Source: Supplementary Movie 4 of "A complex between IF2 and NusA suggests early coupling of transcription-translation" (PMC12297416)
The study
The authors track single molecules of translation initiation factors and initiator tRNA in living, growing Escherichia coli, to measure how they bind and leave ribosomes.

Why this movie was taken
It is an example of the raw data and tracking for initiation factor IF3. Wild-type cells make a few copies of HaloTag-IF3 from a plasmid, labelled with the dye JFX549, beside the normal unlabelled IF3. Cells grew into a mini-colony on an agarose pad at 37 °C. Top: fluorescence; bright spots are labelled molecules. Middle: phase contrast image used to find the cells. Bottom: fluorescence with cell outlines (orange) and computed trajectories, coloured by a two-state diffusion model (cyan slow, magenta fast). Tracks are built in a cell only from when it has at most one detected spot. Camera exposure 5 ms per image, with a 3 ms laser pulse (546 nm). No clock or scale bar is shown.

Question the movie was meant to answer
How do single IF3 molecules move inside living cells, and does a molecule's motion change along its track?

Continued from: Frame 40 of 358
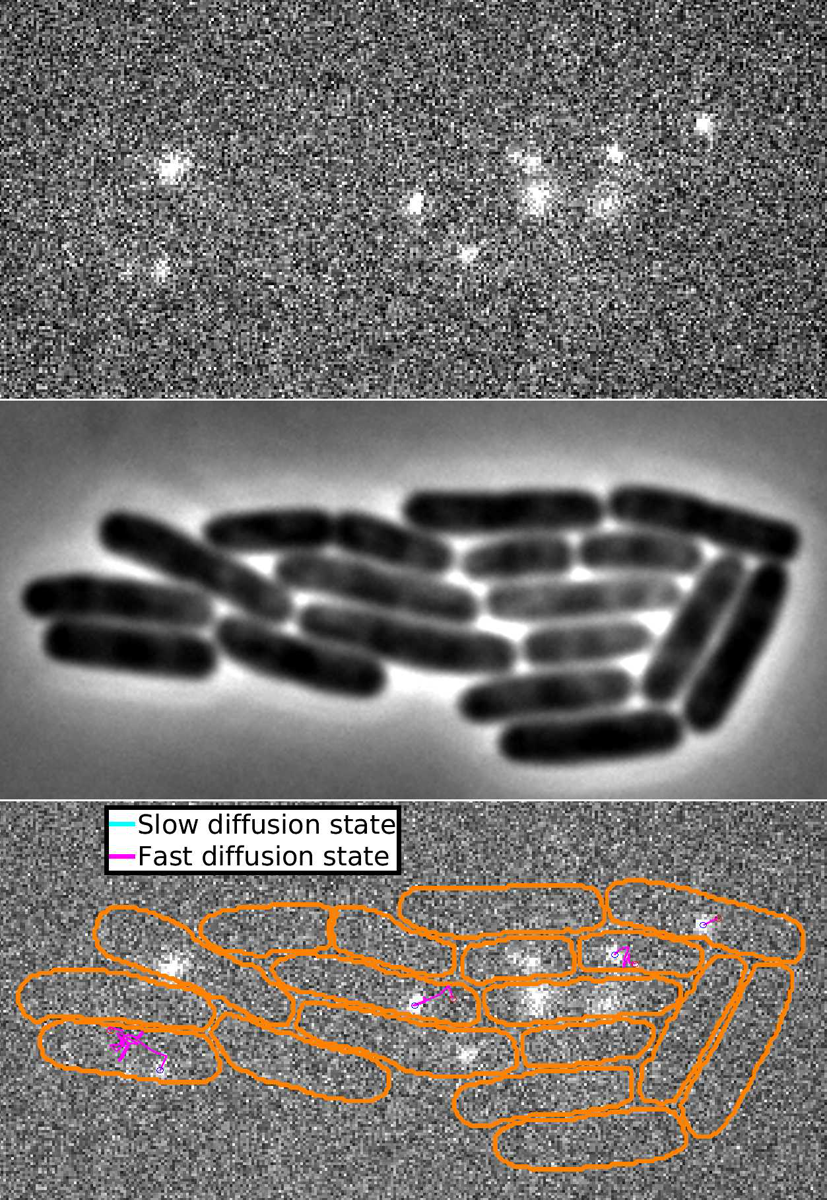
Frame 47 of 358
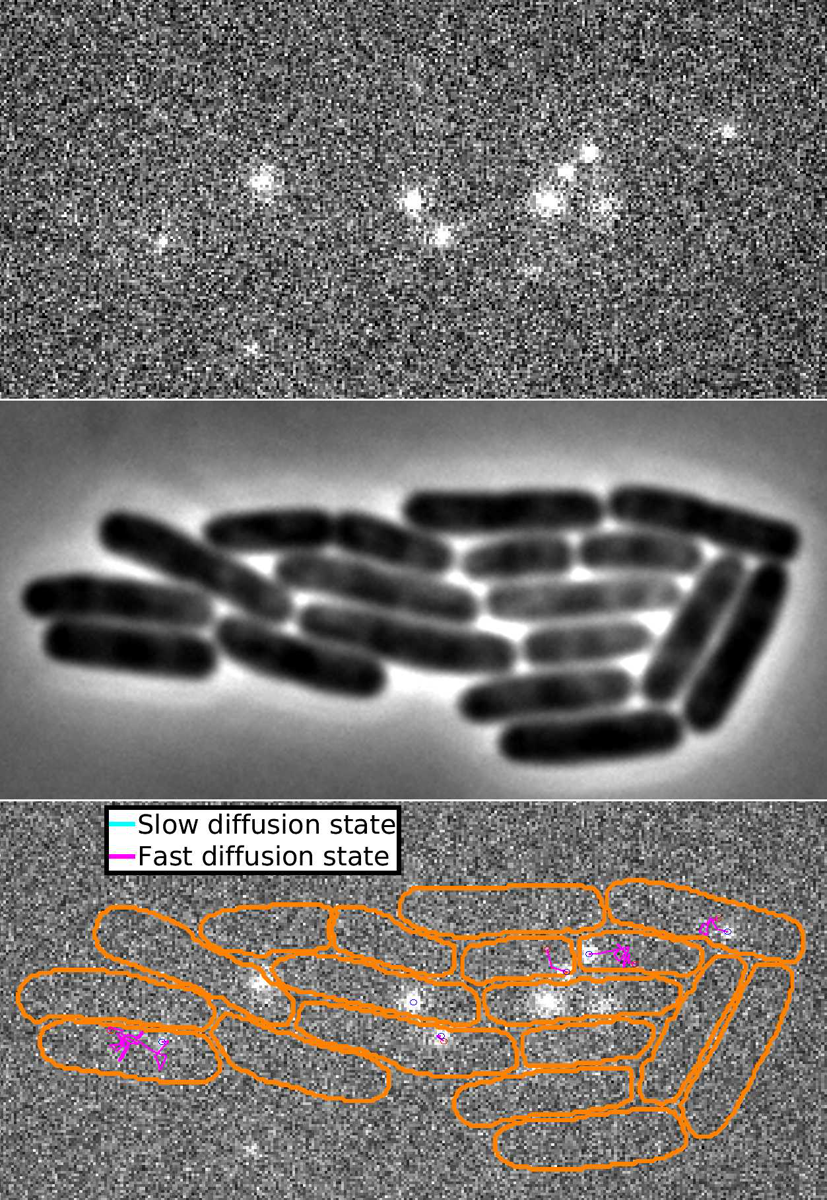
IF3 in the lower central cell remains mobile: still compact, it makes about half a cell width of progress in steps of roughly a sixth of a cell width. Now that it has a track, the model labels it fast, in line with those steps, although the new track is very short. Free diffusion with frequent reversals explains it without a 30S partner.

In the upper-left cell, IF3 drifts at first, then lengthens its steps, runs to the far pole and smears on the way, nearly two cell widths in about 35 ms. Such travel suits free protein better than IF3 on an mRNA-tethered 30S. In the two short cells, fast IF3 molecules approach their facing poles, but neither crosses.

In the rod below, one IF3 stays diffuse for about 30 ms without travelling and then sharpens, while the other sharpens, holds its place and broadens again. Blur without travel suggests defocus or rapid local roaming, so broadening alone is weak evidence of release. No new slow segment appears.

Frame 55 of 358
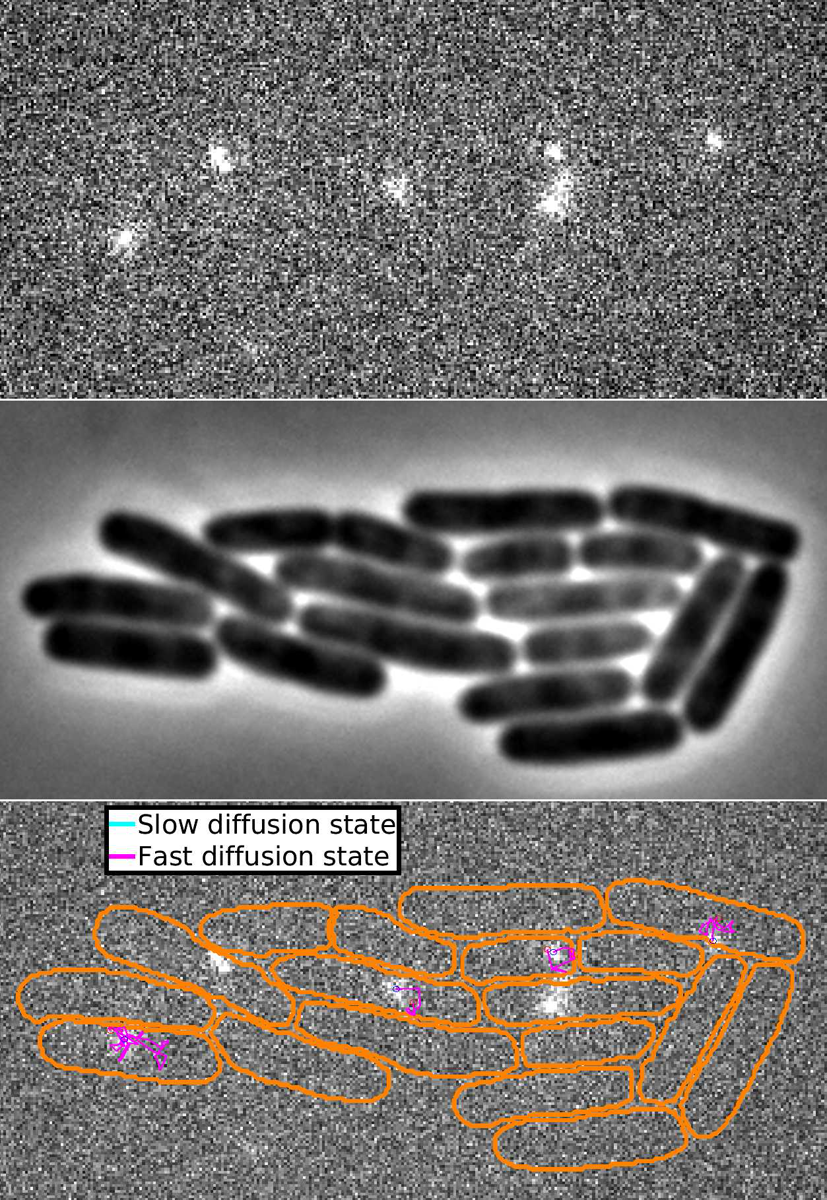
IF3 in the lower central cell now leaves view. It smears over a few exposures, then its signal and track disappear; defocus, perhaps followed by bleaching, would do this, as would faster motion. IF3 in the central cell above becomes compact and starts a new fast track.

Between the two short cells, IF3 probably crosses from the right cell into the left. The right cell's molecule moves in successive exposures from its pole to the junction and then just inside the left cell, where it stays for the rest of the interval, while the left cell's own molecule vanishes at about the same moment. The septum here may also still be open. The poles lie so close that loss of the right molecule and a jump by the left one remain possible.

In the rod below, one IF3 holds its place while the other travels to it and their signals overlap. The steady one remains a good candidate for a ribosome-bound molecule, but the meeting is probably chance, below optical resolution. In the upper-left and lowest left cells, IF3 covers most of a cell width, consistent with free roaming. No slow segment appears.

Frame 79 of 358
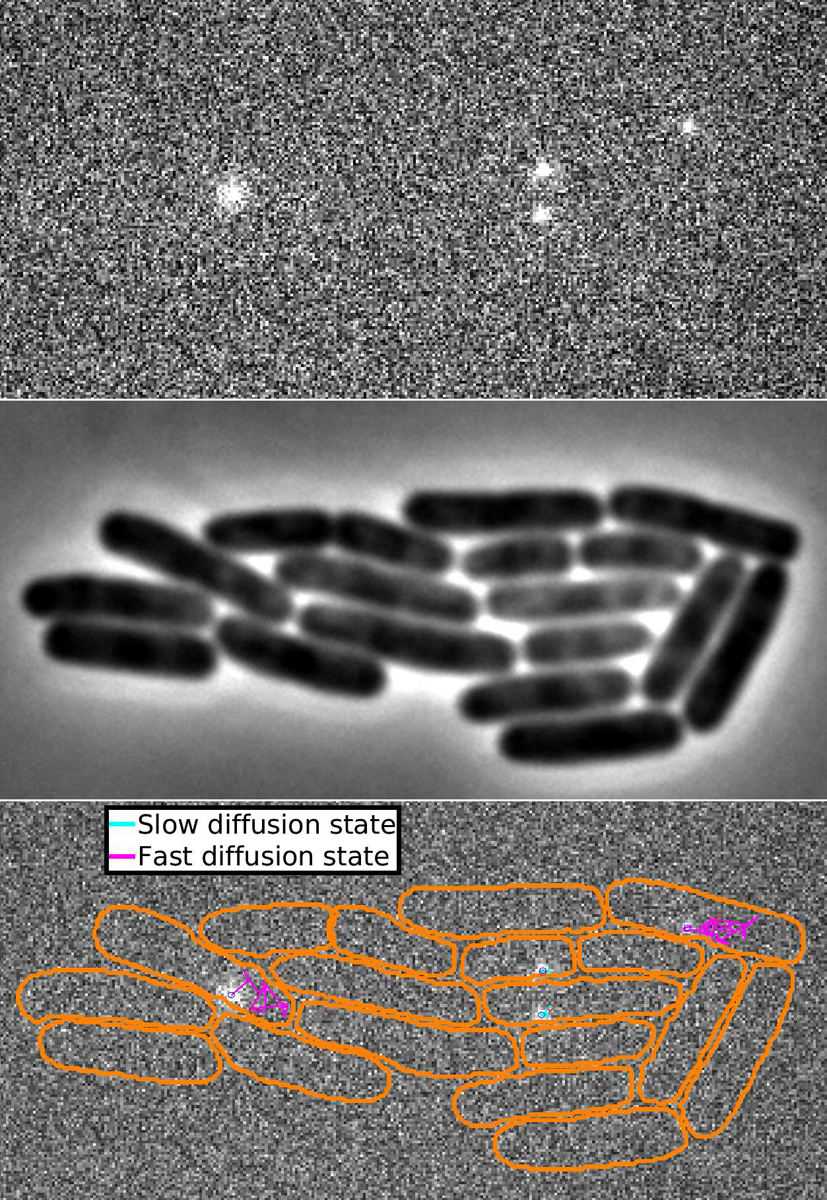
IF3 now shows slow motion in two neighbouring cells, probably while held on 30S subunits. In the rod below the short cells, the two molecules part, overlap again, and only one remains, most simply because the other bleached. The survivor stays close to where the steady molecule had been, and tracking begins with a slow label that has lasted about 80 ms by the end of the interval. Its steps are about a third as long as those of fast-state molecules. This strengthens the earlier case for binding, although the overlap leaves its identity uncertain.

In the left short cell just above, IF3 keeps its fast label, blurs so that its track ends, then sharpens and holds still on a new slow track. Capture by a 30S subunit would produce this order, but the break means that no single track records the switch.

Elsewhere, IF3 in the upper right cell still moves fast, crossing more than a cell width along the rod, and the upper-left molecule roams near one pole. IF3 vanishes from the central and lowest left cells, by bleaching or leaving focus.

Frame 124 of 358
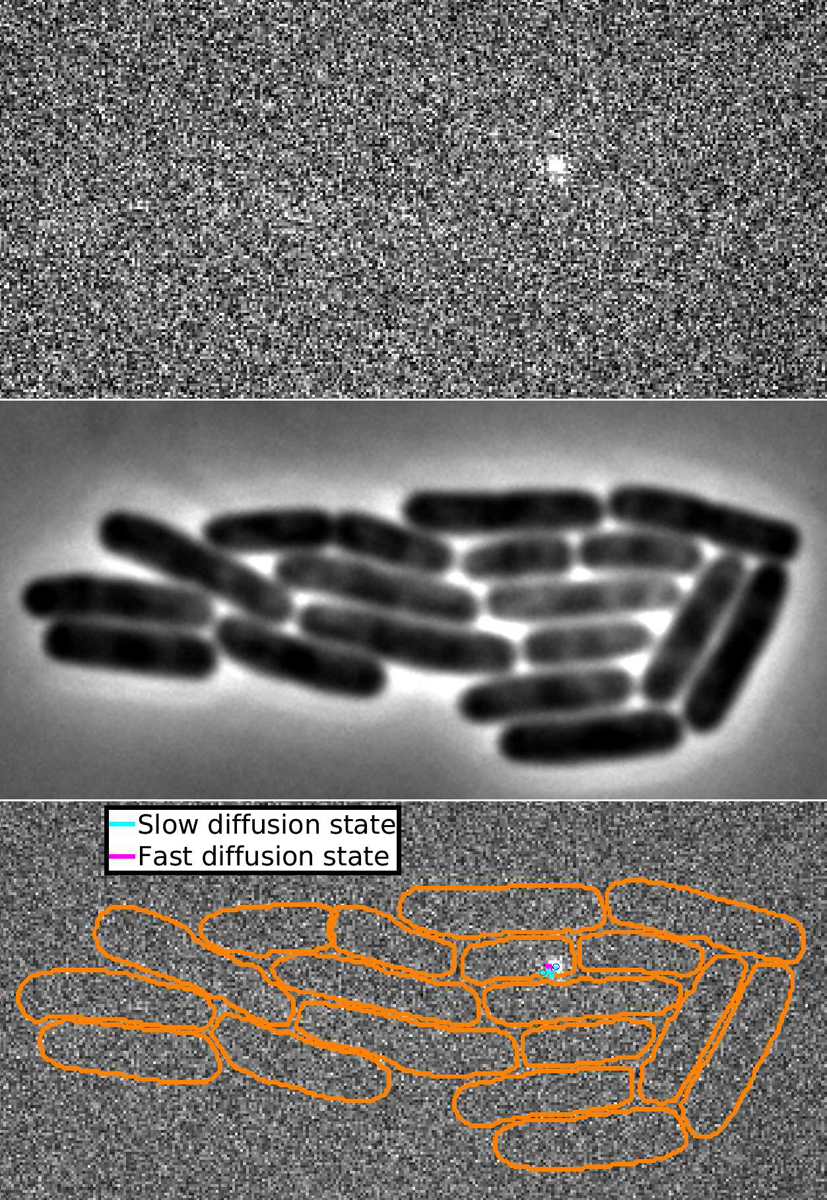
IF3 in the rod below the short cells may now leave its 30S subunit. It holds its place in the slow state, then its track gains a fast segment in which its steps grow about threefold. Over some 45 ms it moves half a cell width across the rod and most of the way back, still compact, and then its signal drops out in one exposure, about 85 ms into this 225 ms interval. Faint smears appear further along the rod afterwards. This switch is recorded within one track, but so short an excursion could also be a mobile IF3–30S complex, and bleaching could explain the loss.

In the left short cell, IF3 stays compact and shifts only a fraction of a cell width overall. Its latest track carries both labels: a fast segment of about 25 ms, then slow motion with hardly any movement. A brief release and rebinding nearby, a burst of complex diffusion or a classification error could each explain it. A long local stay may therefore include several states.

The upper-left cell's IF3 runs to the far pole and back within about 130 ms, typical of free protein. It then disappears, as does the upper right molecule, leaving one clear signal; progressive bleaching is likely, though defocus could contribute.

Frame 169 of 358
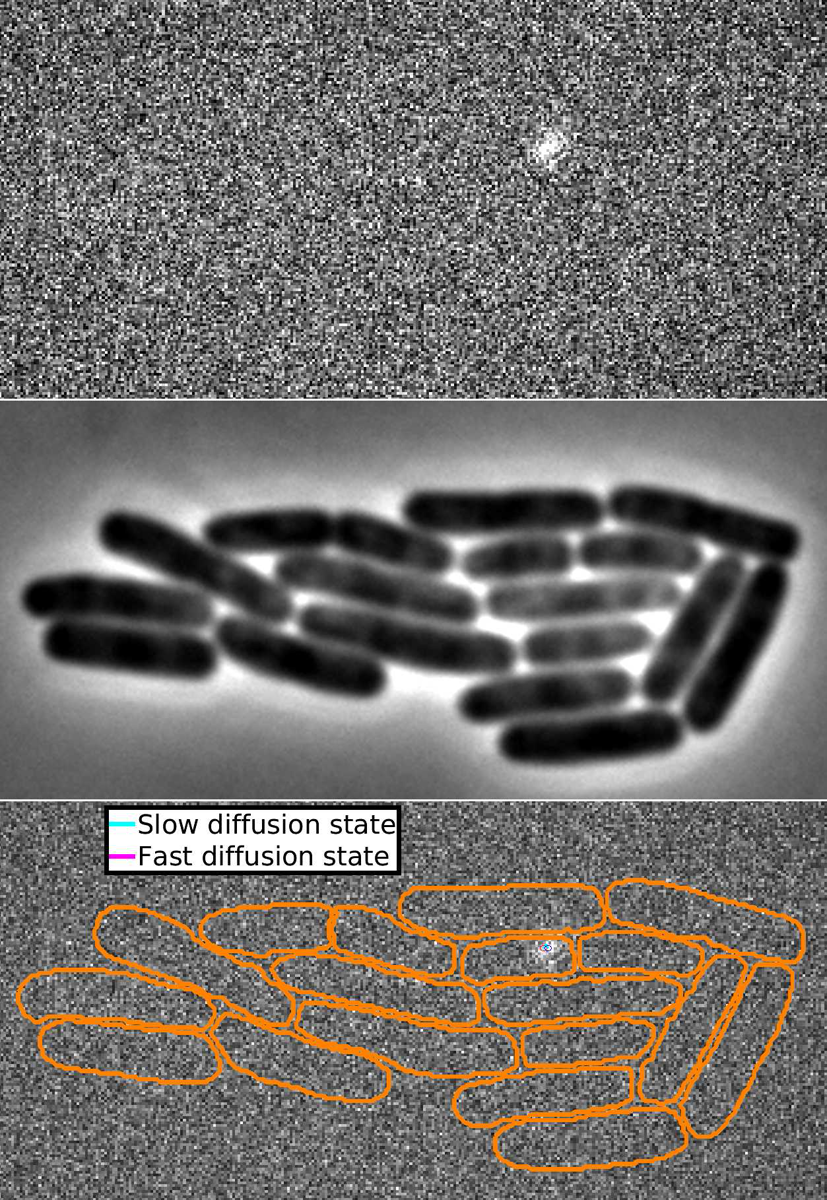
The last clearly visible IF3, in the left short cell, probably stays on a 30S subunit for most of this interval. After the brief fast segment noted earlier, its track carries only new slow steps for about 175 ms, while the molecule wanders about two thirds of a cell width along the rod and back to where it began. A free protein could explore the whole short cell in that time. This restricted wandering suits a large, drifting complex of IF3, 30S and perhaps mRNA, and it is looser than the nearly fixed stay just before.

Its signal then broadens and the slow track ends. For about 35 ms the diffuse signal shifts roughly 0.4 of a cell width toward the opposite side wall, where a new track starts, again with the slow label. The complex may simply have drifted out of focus, or IF3 may have come off briefly and rebound; no fast segment is recorded. No other cell shows a clear lasting spot, apart from a faint signal for a few exposures in the rod below, as expected after progressive bleaching.

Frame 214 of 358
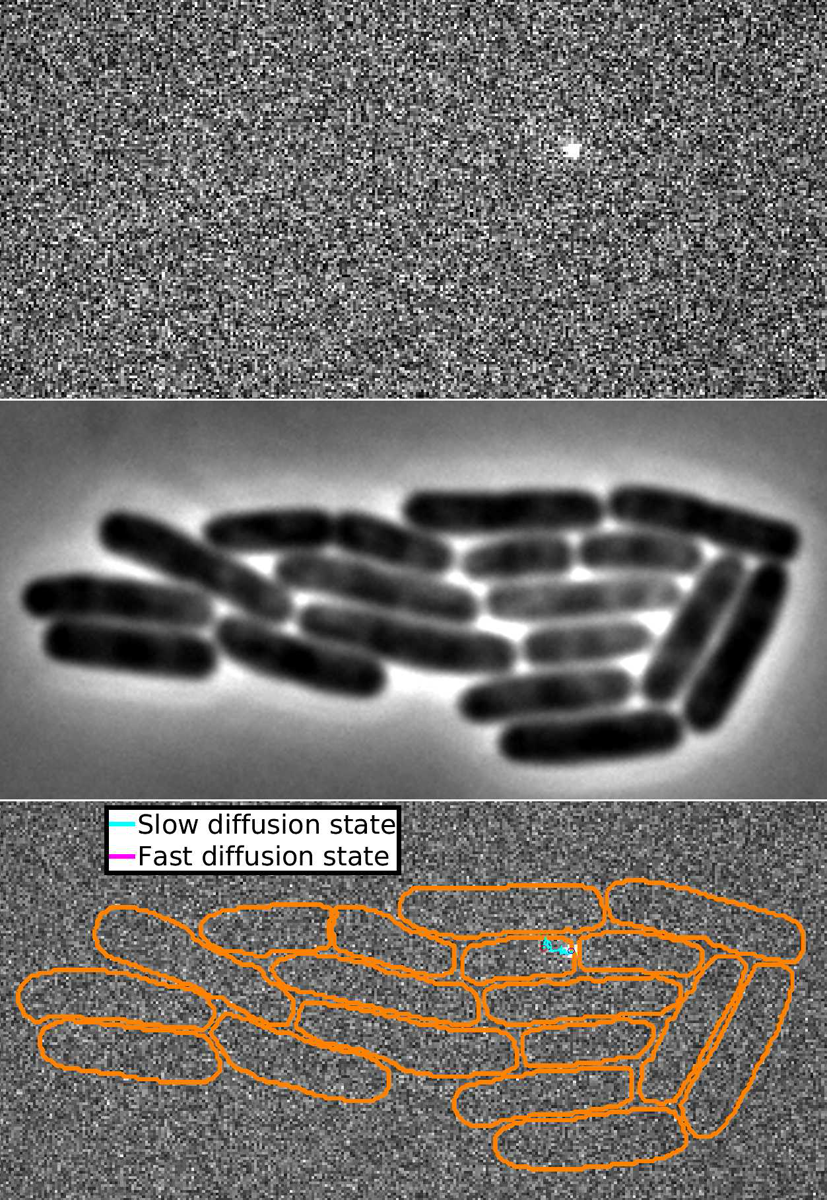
IF3 in the left short cell apparently stays on its large partner, probably a 30S subunit. The broad signal seen at the start of these roughly 225 ms sharpens within about 50 ms, with little change in place, and the track carries only the slow label throughout. The blur was therefore more likely a complex drifting out of focus and back than IF3 set free, although a brief release and rebinding during the earlier untracked gap remains possible.

The molecule creeps more than half a cell width toward the pole facing its neighbour, over a time in which free IF3 could have explored the whole cell. The partner therefore appears to diffuse slowly rather than sit fixed. In other work on *E. coli*, ribosomes are concentrated outside the nucleoid, including at the polar end-caps (PMC4488752), so an IF3–30S complex on mRNA could plausibly end up here. No other cell shows a clear labelled molecule.

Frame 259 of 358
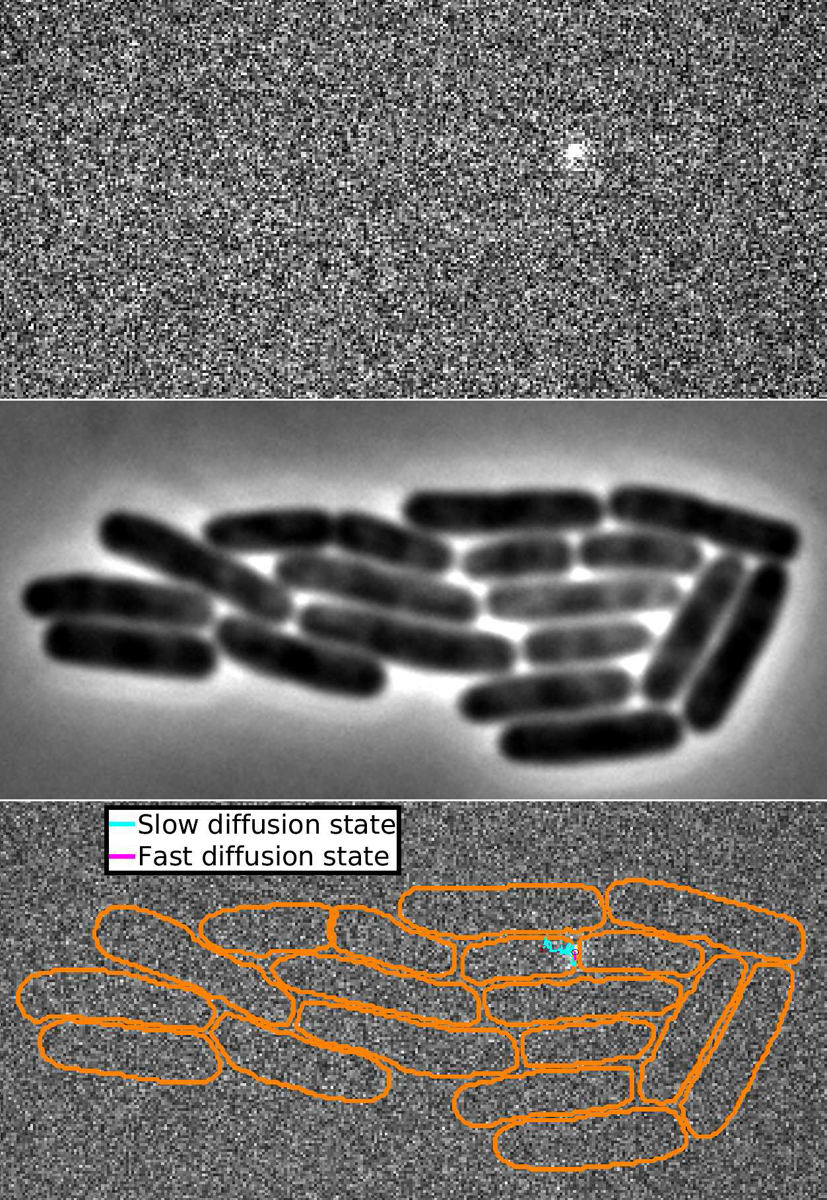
The last bright IF3 probably remains on its large partner, most likely a 30S subunit, now at the pole of the left short cell that faces its neighbour. Over about 225 ms it makes almost no progress along the rod. Instead it wanders roughly half a cell width across the pole, toward one side wall, then the other, then partly back. Free IF3 should have left for the rest of the cell many times over in this period, so the molecule behaves like a slowly diffusing complex, with the curved pole perhaps limiting it further.

The track stays mainly slow, with what looks like a very short fast segment near the pole at the end. The molecule does not leave, so a classification error or a burst of complex motion is as likely as release.

In the adjoining short cell, a faint signal appears near the far pole for a few tens of milliseconds, then is lost. An IF3 entering focus, or a dye recovering from a dark state, could explain it, so bleaching may not account for every earlier disappearance.

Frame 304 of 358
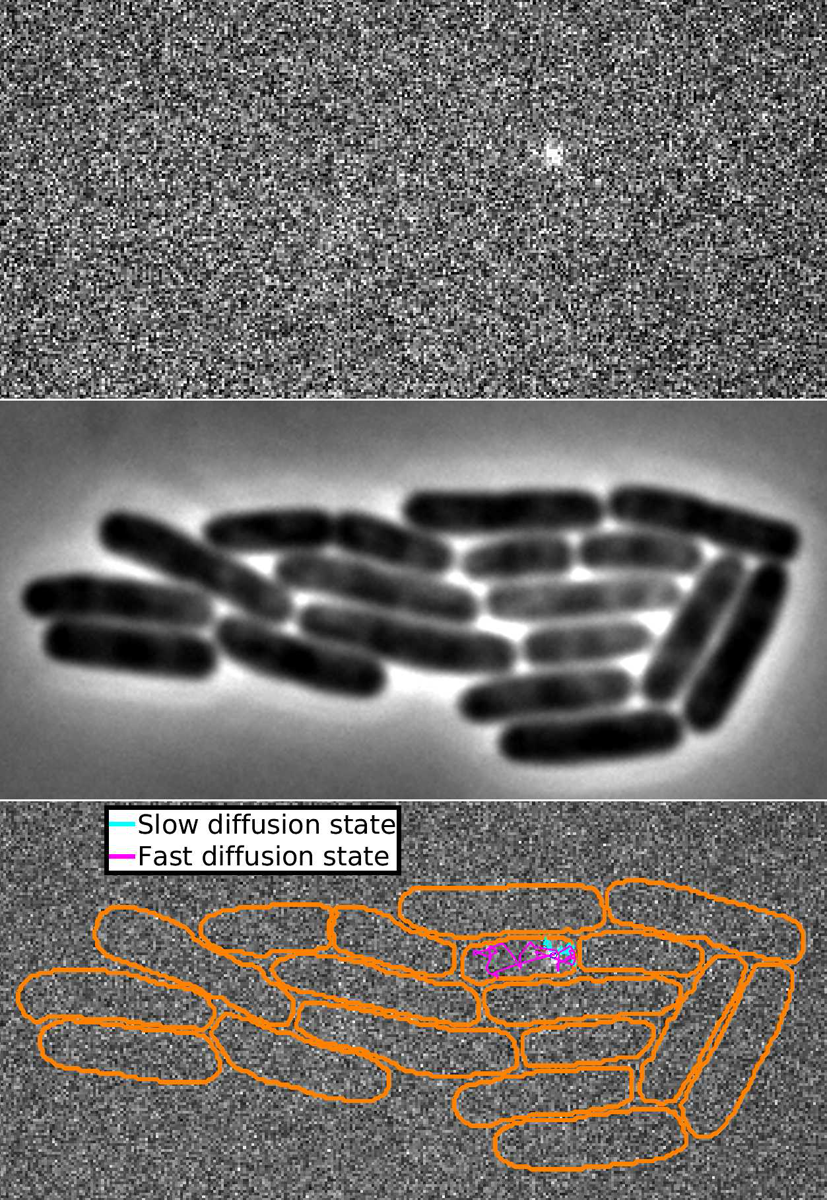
IF3 in the left short cell has now almost certainly left its large partner, giving the clearest slow-to-fast switch so far. Its steps become about three times longer. For roughly the first 75 ms it stays in the half of the cell near the pole facing its neighbour, with a fast label. It next covers more than one and a half cell widths in about 10 ms, roams near the far pole for about 95 ms, and comes most of the way back in the last 40 ms. Travel this quick and wide suits free protein, and is hard to explain with IF3 still on a 30S subunit. The track appears continuous from its slow part, so the switch belongs to one molecule unless the longest leap hides an exchange with a second one. The short fast segment I called ambiguous was therefore probably the start of release.

The release would fit IF3 leaving as initiation finishes and the 50S joins, but dissociation without initiation would look the same; in vitro, IF3 readily leaves a 30S that lacks the other factors (PMC8266586). The fast label then lasts about 225 ms with no new slow segment, so any rebinding was too brief for the model to resolve.

